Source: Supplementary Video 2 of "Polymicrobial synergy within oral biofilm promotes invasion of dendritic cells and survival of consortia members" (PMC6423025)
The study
The authors grow Streptococcus gordonii, Fusobacterium nucleatum and Porphyromonas gingivalis alone or together and test how growth as a consortium affects the bacteria and their interaction with dendritic cells, in culture and in patients with periodontitis.

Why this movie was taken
It is one of a pair comparing bacteria mixed just before the cells are added (immature consortium) with bacteria already grown together for 12 h (mature consortium, this movie). Human monocyte-derived dendritic cells (MoDCs), cultured with GM-CSF and IL-4 to an immature state, were put in the upper chamber of a membrane double-chamber slide with the bacteria in the lower chamber. Single greyscale panel, no fluorescent marker described; x40, onstage incubator at 37 °C and 5% CO2, imaged for 24 h. Frame interval and scale not given. In-frame labels read "mature consortium" and "Immature DCs", the latter beside a bright round cell; no clock is visible.

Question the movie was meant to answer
How do MoDCs behave over 24 h with a mature consortium, in shape, in engagement with bacteria and in contact with one another?

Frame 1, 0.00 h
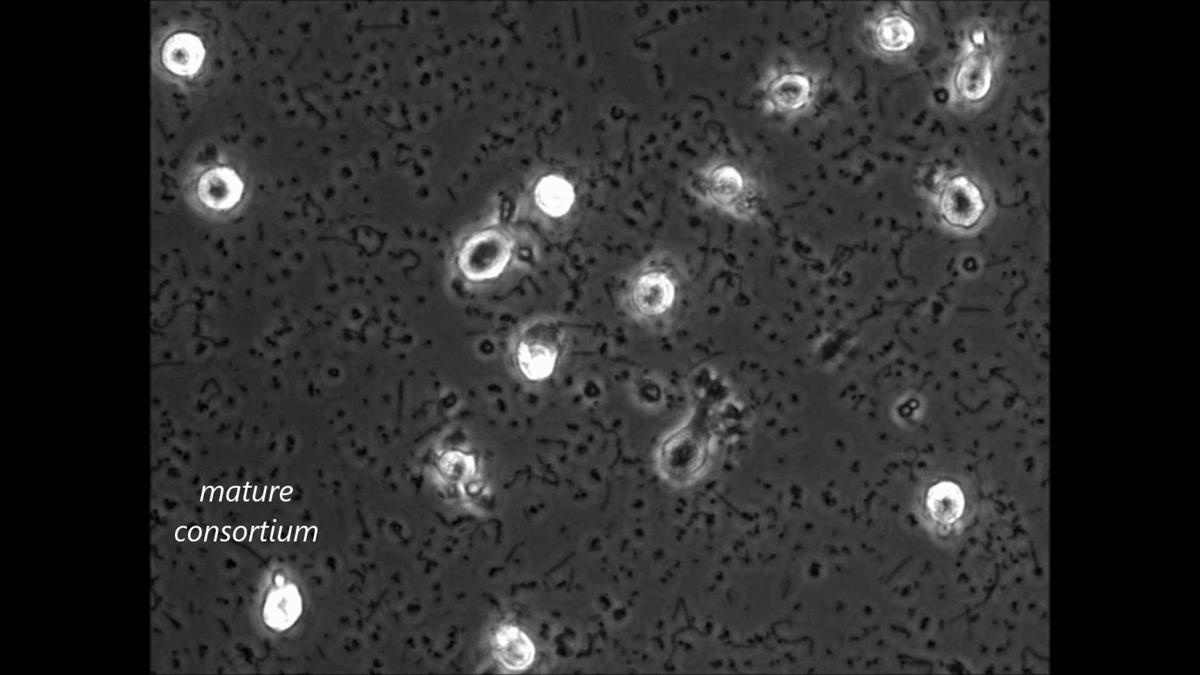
Immature dendritic cells are the sentinels of mucosal tissue: they sample their surroundings by macropinocytosis and phagocytosis and detect microbes through receptors such as TLR2, TLR4 and DC-SIGN. In other work, such signals typically make them mature, with longer dendrites, less uptake, altered migration and often clustering, in readiness to prime T cells. P. gingivalis is known to subvert parts of this programme. The experiment asks how these cells respond to three species that have already grown together for 12 h.

At the start, about sixteen MoDCs lie mostly apart, and most are compact, round and phase-bright, which fits weakly spread immature cells, though a dying or detached cell can also look like this. A few are already polarised: one extends a thick process into a clump of dark particles, and another bears short projections toward a close neighbour, with thin veils of cytoplasm around several bodies. The bacteria form a dispersed lawn of dots, wavy chains and straight filaments, probably cocci or short rods, streptococcal chains and fusobacteria respectively, though shape alone cannot assign species. Bacteria and cells appear together in this view despite the two-chamber design, so contact looks possible, but a still frame cannot distinguish overlap from attachment or uptake.

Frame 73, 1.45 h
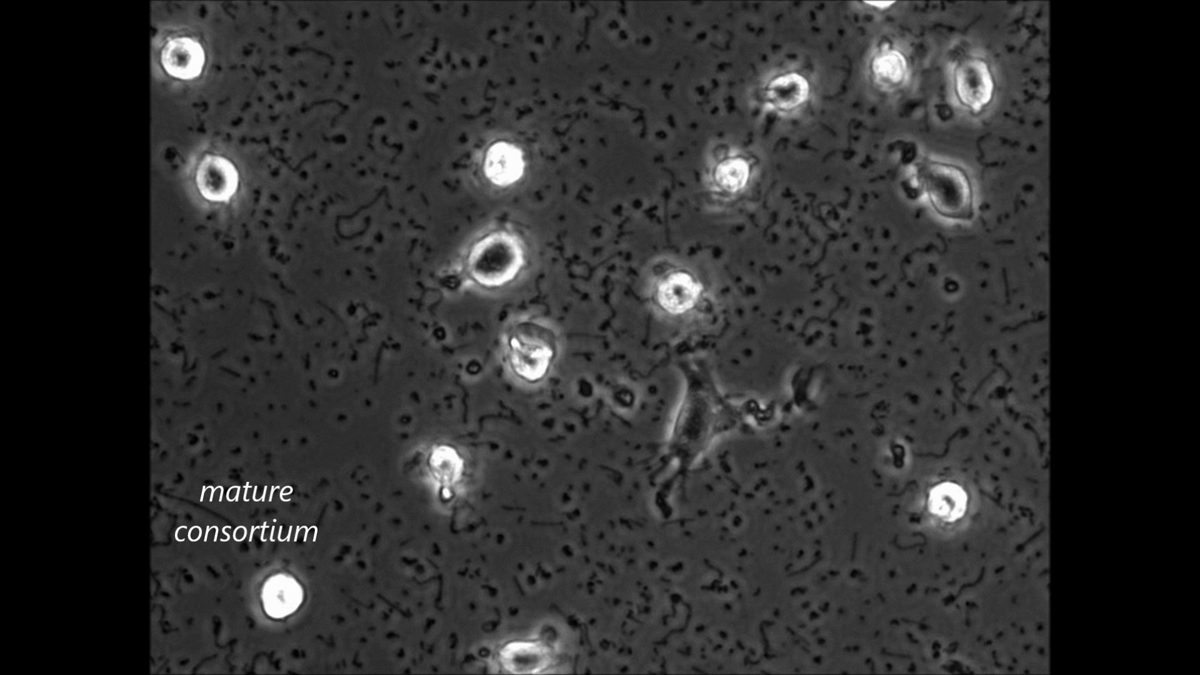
A minority of the MoDCs are now spreading and probing, while most stay round. The cell that reached into dark particles flattens, its bright rim shrinking by about half over the first 1.2 h, as it goes from one process to several. By 1.45 h a side arm points to a dark clump that has itself shifted closer. That clump switches between rod, star and forked outlines every few minutes, which passive bacteria would not be expected to do, so ruffling membrane, perhaps a motile cell fragment, is a strong rival to a bacterial aggregate. A second cell, at the upper right, has become spindle-shaped, its process ending among dark bodies. This probably reflects Rac- and Cdc42-driven actin protrusion anchored by integrins. Bacterial sensing could trigger it, but so could ordinary settling on the membrane.

Other probing is reversible: the cell that reached toward its round neighbour sent out a second process by 0.48 h, withdrew both by 0.96 h, elongated briefly, then rounded up again. No lasting contact or cluster forms. Dark tips could be bound bacteria or dense cytoplasm, so uptake remains unproven, and the lawn shows no obvious clearing.

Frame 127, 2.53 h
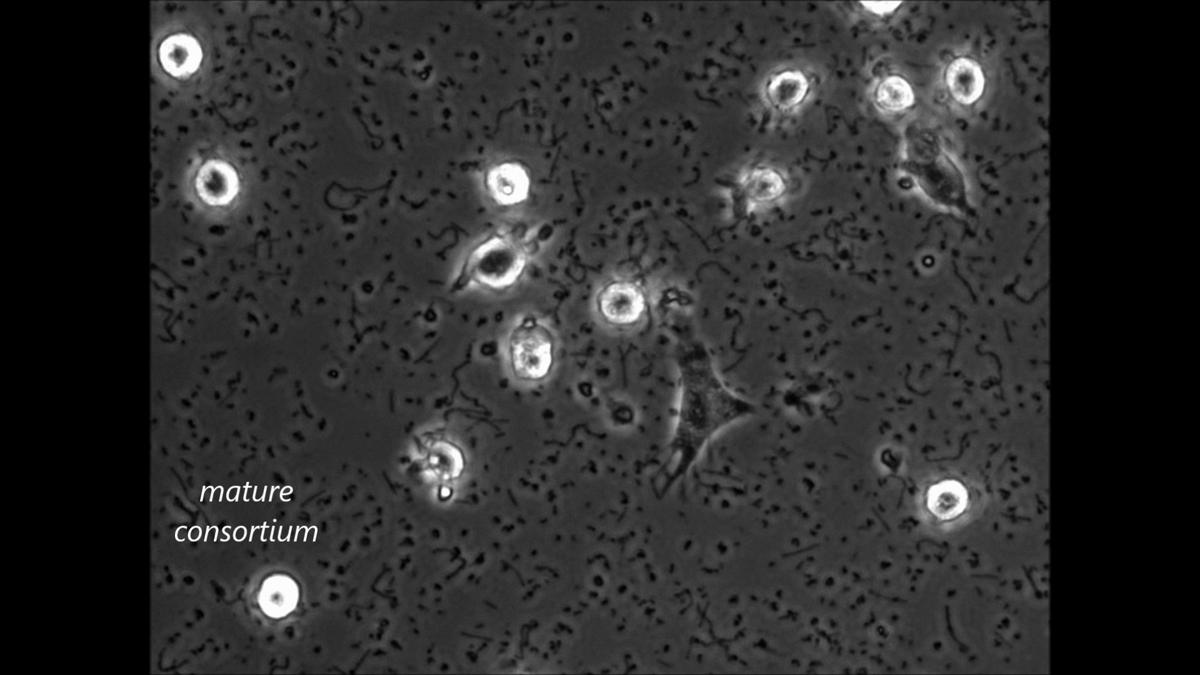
Spreading is now being sustained in a second MoDC, while most of the population stays round. The spindle-shaped cell at the upper right loses about half of its bright rim, mainly between 1.7 and 2.5 h, and flattens with a broad end toward a small round cell that has moved nearer. Their edges nearly meet, but a stable contact is not established. The first spread cell keeps its footprint while remodelling its arms: its side arm tapers to a clean point by 2.53 h and its upper process lengthens. A dark body at the side tip at 2.35 h is no longer distinct there, which could mean uptake, release, a focus change or a folded-back ruffle; the larger clump remains outside and keeps changing shape.

Other cells cycle through protrusion and retraction. One becomes bipolar by 1.81 h, shortens, then extends both ends again, probably because actin-driven extensions are not yet stably anchored. The central round cell slides about one cell diameter sideways after 2.17 h, but the spread cell's upper process grows up alongside it, and by 2.53 h ruffled projections lie between the two, so they remain neighbours although contact is unproven. The lawn still shows no obvious clearing.

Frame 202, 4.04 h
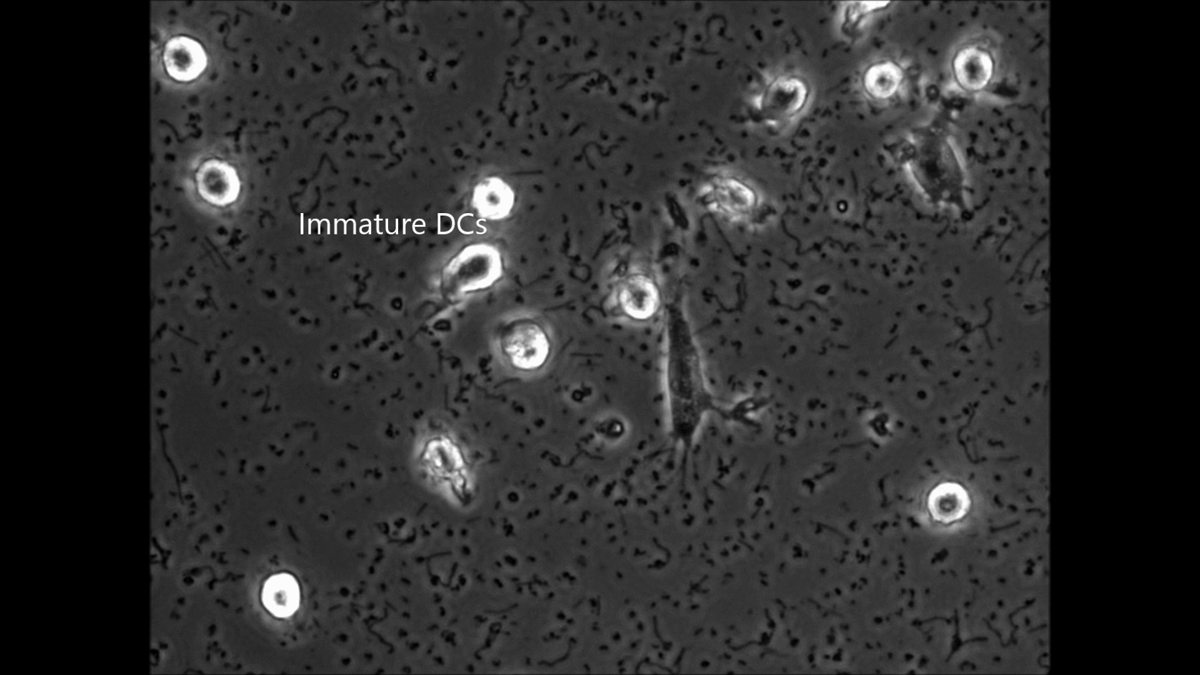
The first spread MoDC is now reshaping around a narrow axis. Between 2.53 and 3.30 h it narrows from a triangle into a spindle, and fine fibres persist at its lower end. This probably reflects actomyosin contraction against remaining adhesions. Its pointed side arm meets the dark clump from about 2.6 h, and thin straight threads from the cell's flank then run to it, as at 3.54 h. The clump stays close by while changing between loop, rod and branched outlines, so it behaves more like ruffling membrane, either the cell's own arm tip or a separate motile fragment, than like bacteria held on a tether. Internalisation is not shown.

Ruffles bridge the gap between the central round cell and this MoDC's upper process by about 2.6 h, and from 2.77 h the round cell lies against the process, so a longer-lived contact is possible, but adhesion is unproven.

Elsewhere, one MoDC extends a long arm by 3.30 h, withdraws it by 3.54 h, then probes again briefly. The lower-left cell loosens and elongates from 3.54 h. Most others stay round, and the lawn shows no clear depletion.

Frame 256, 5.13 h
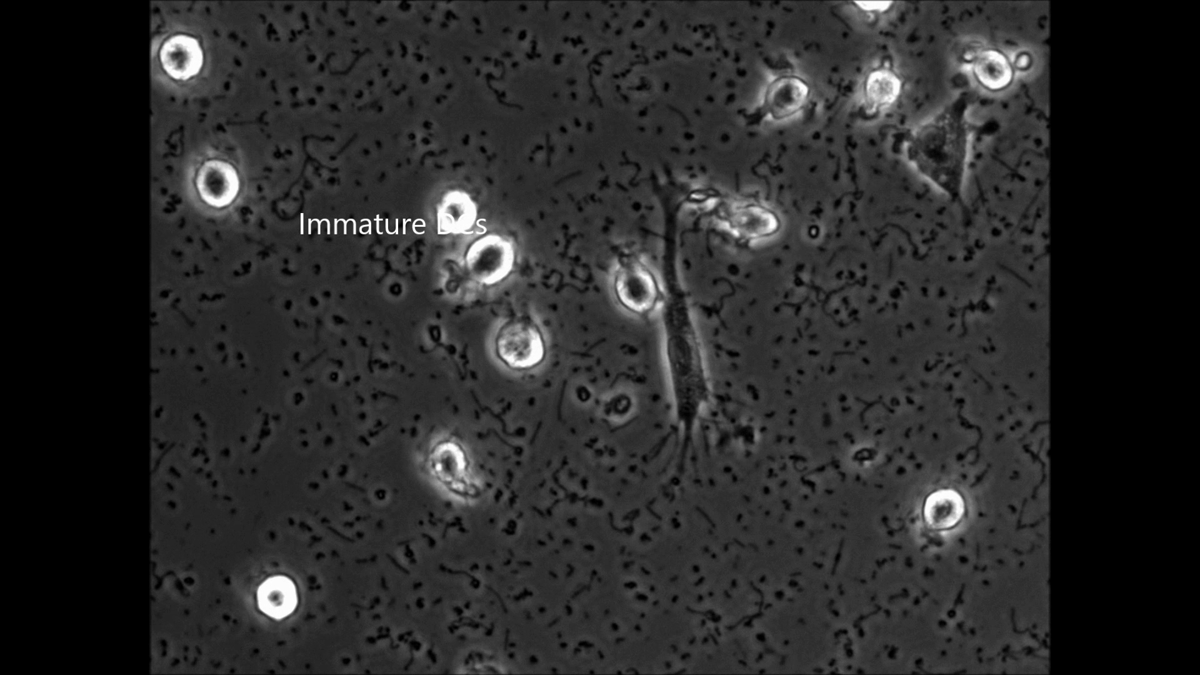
The first spread MoDC is polarising along one axis: it extends its upper process while its lower fibres hold their place, and by 5.13 h it spans roughly seven round-cell diameters. The process becomes a continuous dark shaft by 4.40 h, with a changing, forked tip, probably an actin-rich zone pushing forward against rear adhesions. The dark structure at its side arm looks separate at 4.22 h and joined again by about 4.4 h, and lies close to the body by 5.13 h, reshaping throughout; it is probably ruffling membrane or a cell fragment, and bacterial uptake remains unproven.

This MoDC is also becoming a meeting point. The central round cell has stayed at its flank for over two hours, making adhesion more plausible. By 5.13 h looped projections bridge its tip and the irregular upper neighbour, though which cell made them is unclear.

The upper-right spread cell broadens into a triangle and sends its apex toward its round neighbour. That neighbour bears rounded, bleb-like bodies from about 4.58 h, possibly from cortical contraction or early death. Most others stay round, and the bacterial lawn shows no clear depletion.

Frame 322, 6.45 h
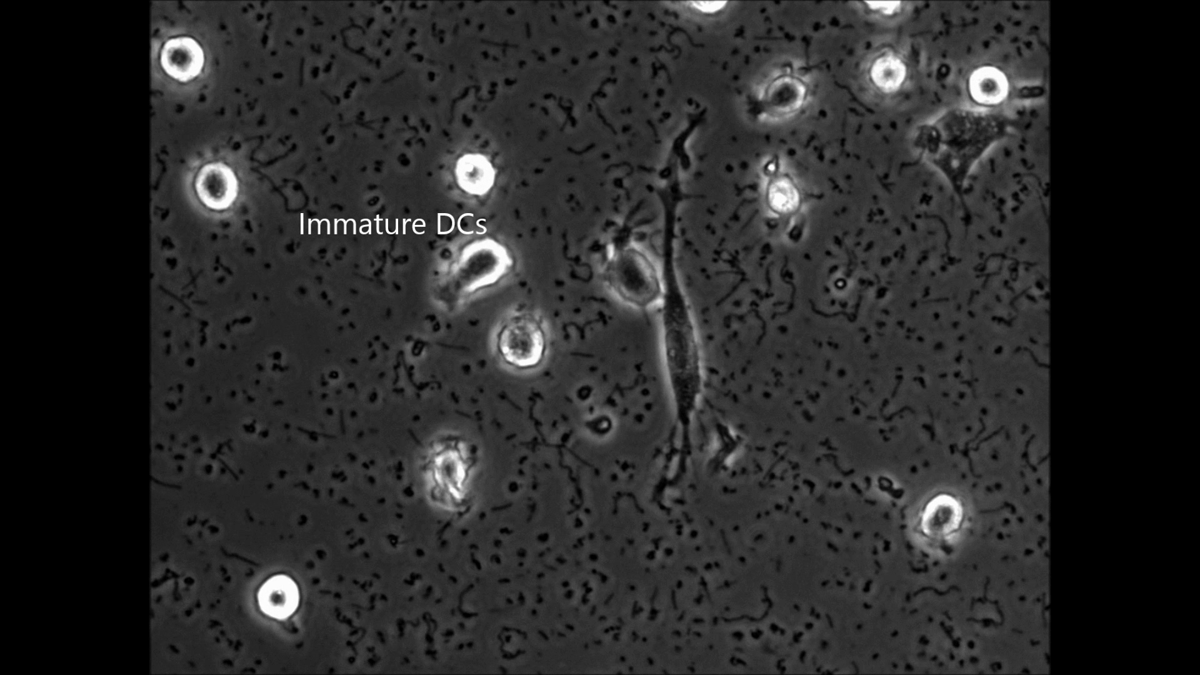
A third MoDC is now spreading: the central cell, still pressed against the first spread cell, loses about half of its bright rim between 5.9 and 6.45 h. It repeatedly puts out dark projections on its free side, branched by 6.45 h. Over three hours of apposition supports adhesion between the two, and that contact or shared substrate cues could promote its spreading.

The first MoDC keeps elongating. Its upper tip forks, forms a looped fold by 6.01 h, fans out, then narrows into a longer process, probably through Rac-driven ruffling. Its lower fibres consolidate into a thicker process. The dark structure at its side arm alternates between a looped fold and a dark knot, as ruffling membrane does, while fine threads from the cell's flank stay in place beside it.

The bridge to the upper neighbour breaks by 5.57 h, and that cell rounds up by 6.01 h before projecting again. The upper-right blebbing cell regains a smooth outline, which weakens the early-death reading, and from about 6 h it comes to rest against the upper margin of its spread neighbour, a second close apposition. Bacteria show no clear depletion.

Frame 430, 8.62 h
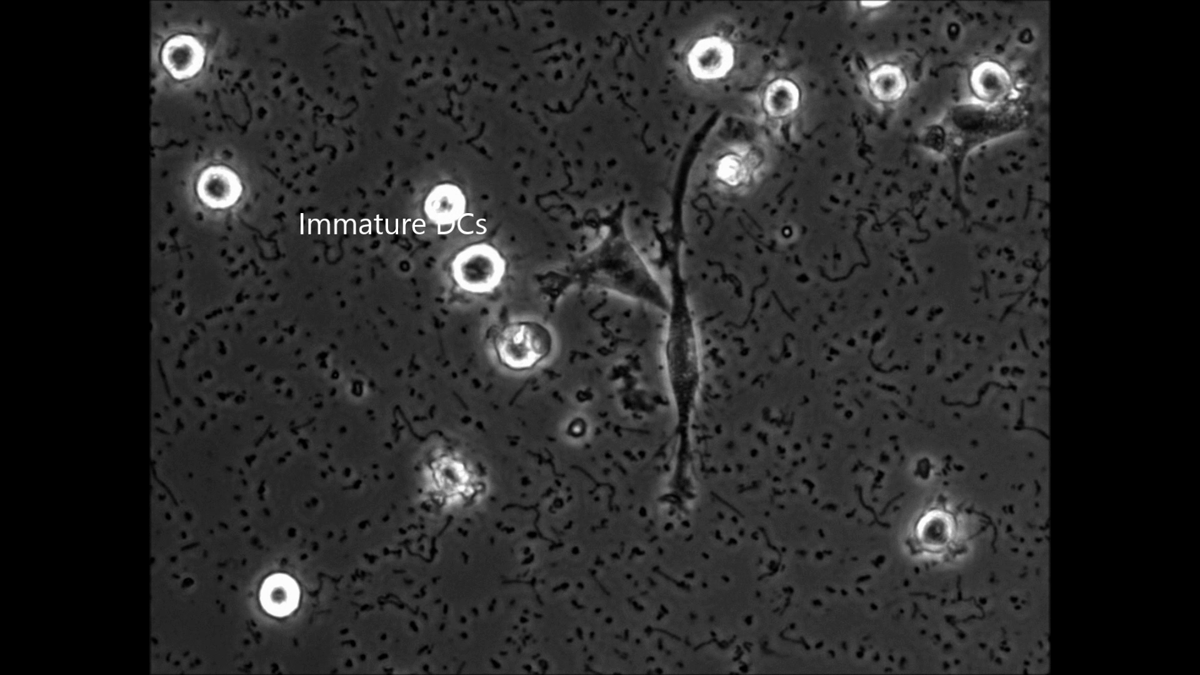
The central MoDC completes the change from round to spread while staying joined to the first spread MoDC. It sends out two arms by 6.81 h, remodels their looped tips, and by 8.62 h is a flat triangle with its base still against its partner. The persistent junction strengthens the case for adhesion, and the free-side arms probably pull the cell flat through new substrate adhesions.

The dark structure at the first MoDC's flank travels: it slides down to the foot by 6.8 h, overlies it between about 7.0 and 7.7 h, emerges along the opposite flank by 7.80 h and lies clear of the cell by 8.0 h, still reshaping. It probably is the dark cluster beside the body at 8.62 h. That path fits a motile, ruffling cell fragment better than a withdrawn arm or gathered bacteria, although its origin is unknown. The upper process looks interrupted at 7.18 h, is continuous again by 7.54 h, then lengthens and curves toward the irregular upper neighbour, which has itself moved closer. Contact there is unproven.

The upper-right spread cell widens along the round cell resting on its margin, and granules collect there. Spreading remains selective: the bipolar cell near the label retracts and rounds by 6.81 h, and the cell below it bulges on one side. The bacterial lawn shows no clear depletion.

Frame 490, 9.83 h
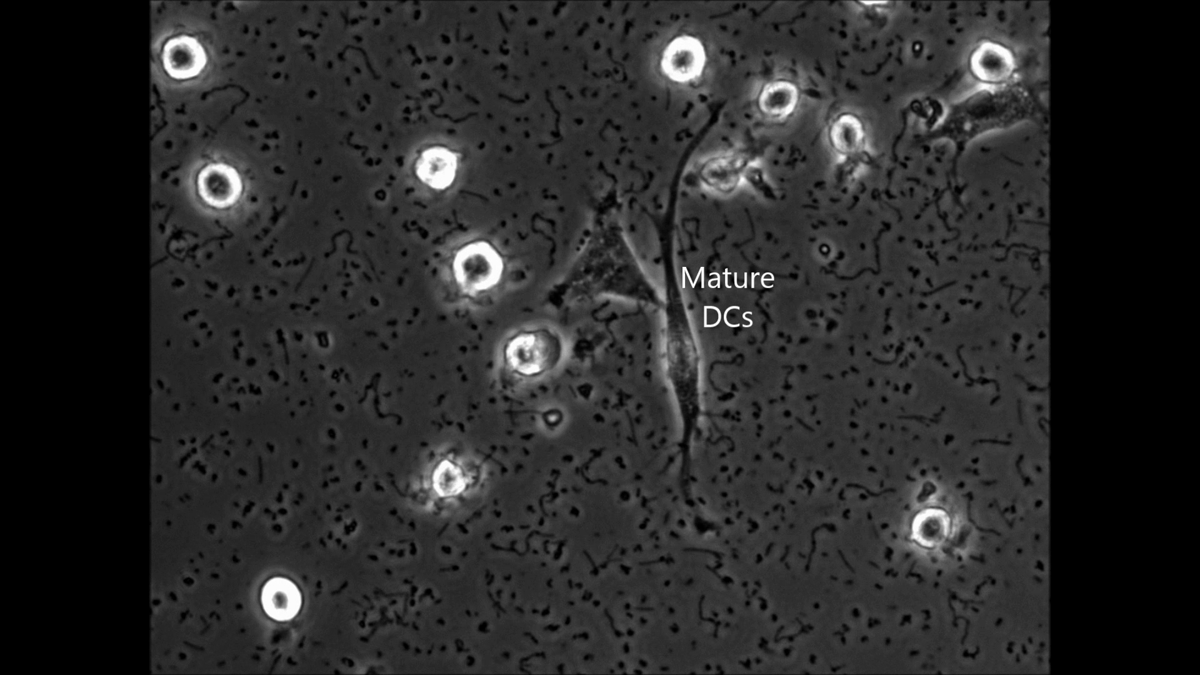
The two joined MoDCs now hold a stable spread state while their arms keep sampling, and the label switches to "Mature DCs" beside them. That fits a dendritic shape, but no CD83, CD86 or other maturation marker is shown. The central triangle keeps its base against its partner. Its free arm reaches the vacuolated round neighbour at about 9.43 h, then separates, a brief touch rather than a lasting junction. Granules in its flat body could be endosomes or ingested bacteria.

The first MoDC's upper process thins, and its lower end draws out to a narrow strand, probably as traction stretches it between adhesions. A small loop between the two cells appears by 9.03 h and is gone by 9.63 h, consistent with transient ruffling.

The irregular upper neighbour loses much of its brightness and ruffles, suggesting that it is starting to spread, while a round cell moves toward it and puts out projections. The dark cluster moves away from the first MoDC toward the vacuolated cell, changing outline as it goes, which again favours a motile cell fragment over loose bacteria. At the upper right, the round cell still lies on the spread cell's margin and begins to stretch away from it. Most others stay round.

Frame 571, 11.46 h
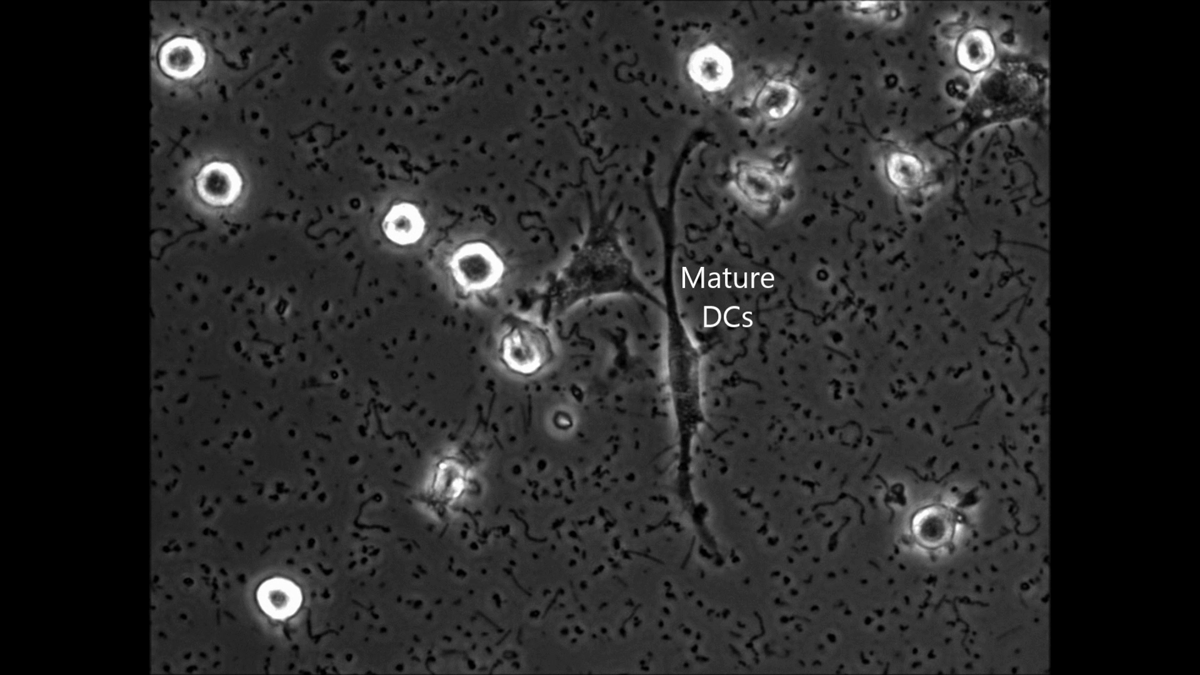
The joined MoDC pair now becomes part of a small contact chain. The central triangle drives a ruffled free arm toward the vacuolated round neighbour, meets it by about 10.65 h and is still touching at 11.46 h, with its base on the first MoDC. The earlier brief touch has become a contact of about 0.8 h, so adhesion is more plausible, though overlap remains possible. Two round cells line up beyond it, one having moved in since 10.37 h, but their mutual adhesion is unproven.

Both spread cells also branch. The triangle's blunt apex splits into several thin processes by 11.18 h, while the first MoDC adds a second upper branch and its original tip draws back after 10.91 h. This probably reflects actin protrusion competing with actomyosin retraction.

At the upper right, the other spread cell bears long thin processes, and the round cell on its margin lifts partly away at about 10.4 h, then settles back by 10.8 h. The nearby dark cluster changes from curved strip to ring and back, as a ruffling fragment would. The upper neighbour keeps ruffling without spreading fully, and bacteria show no clear depletion.

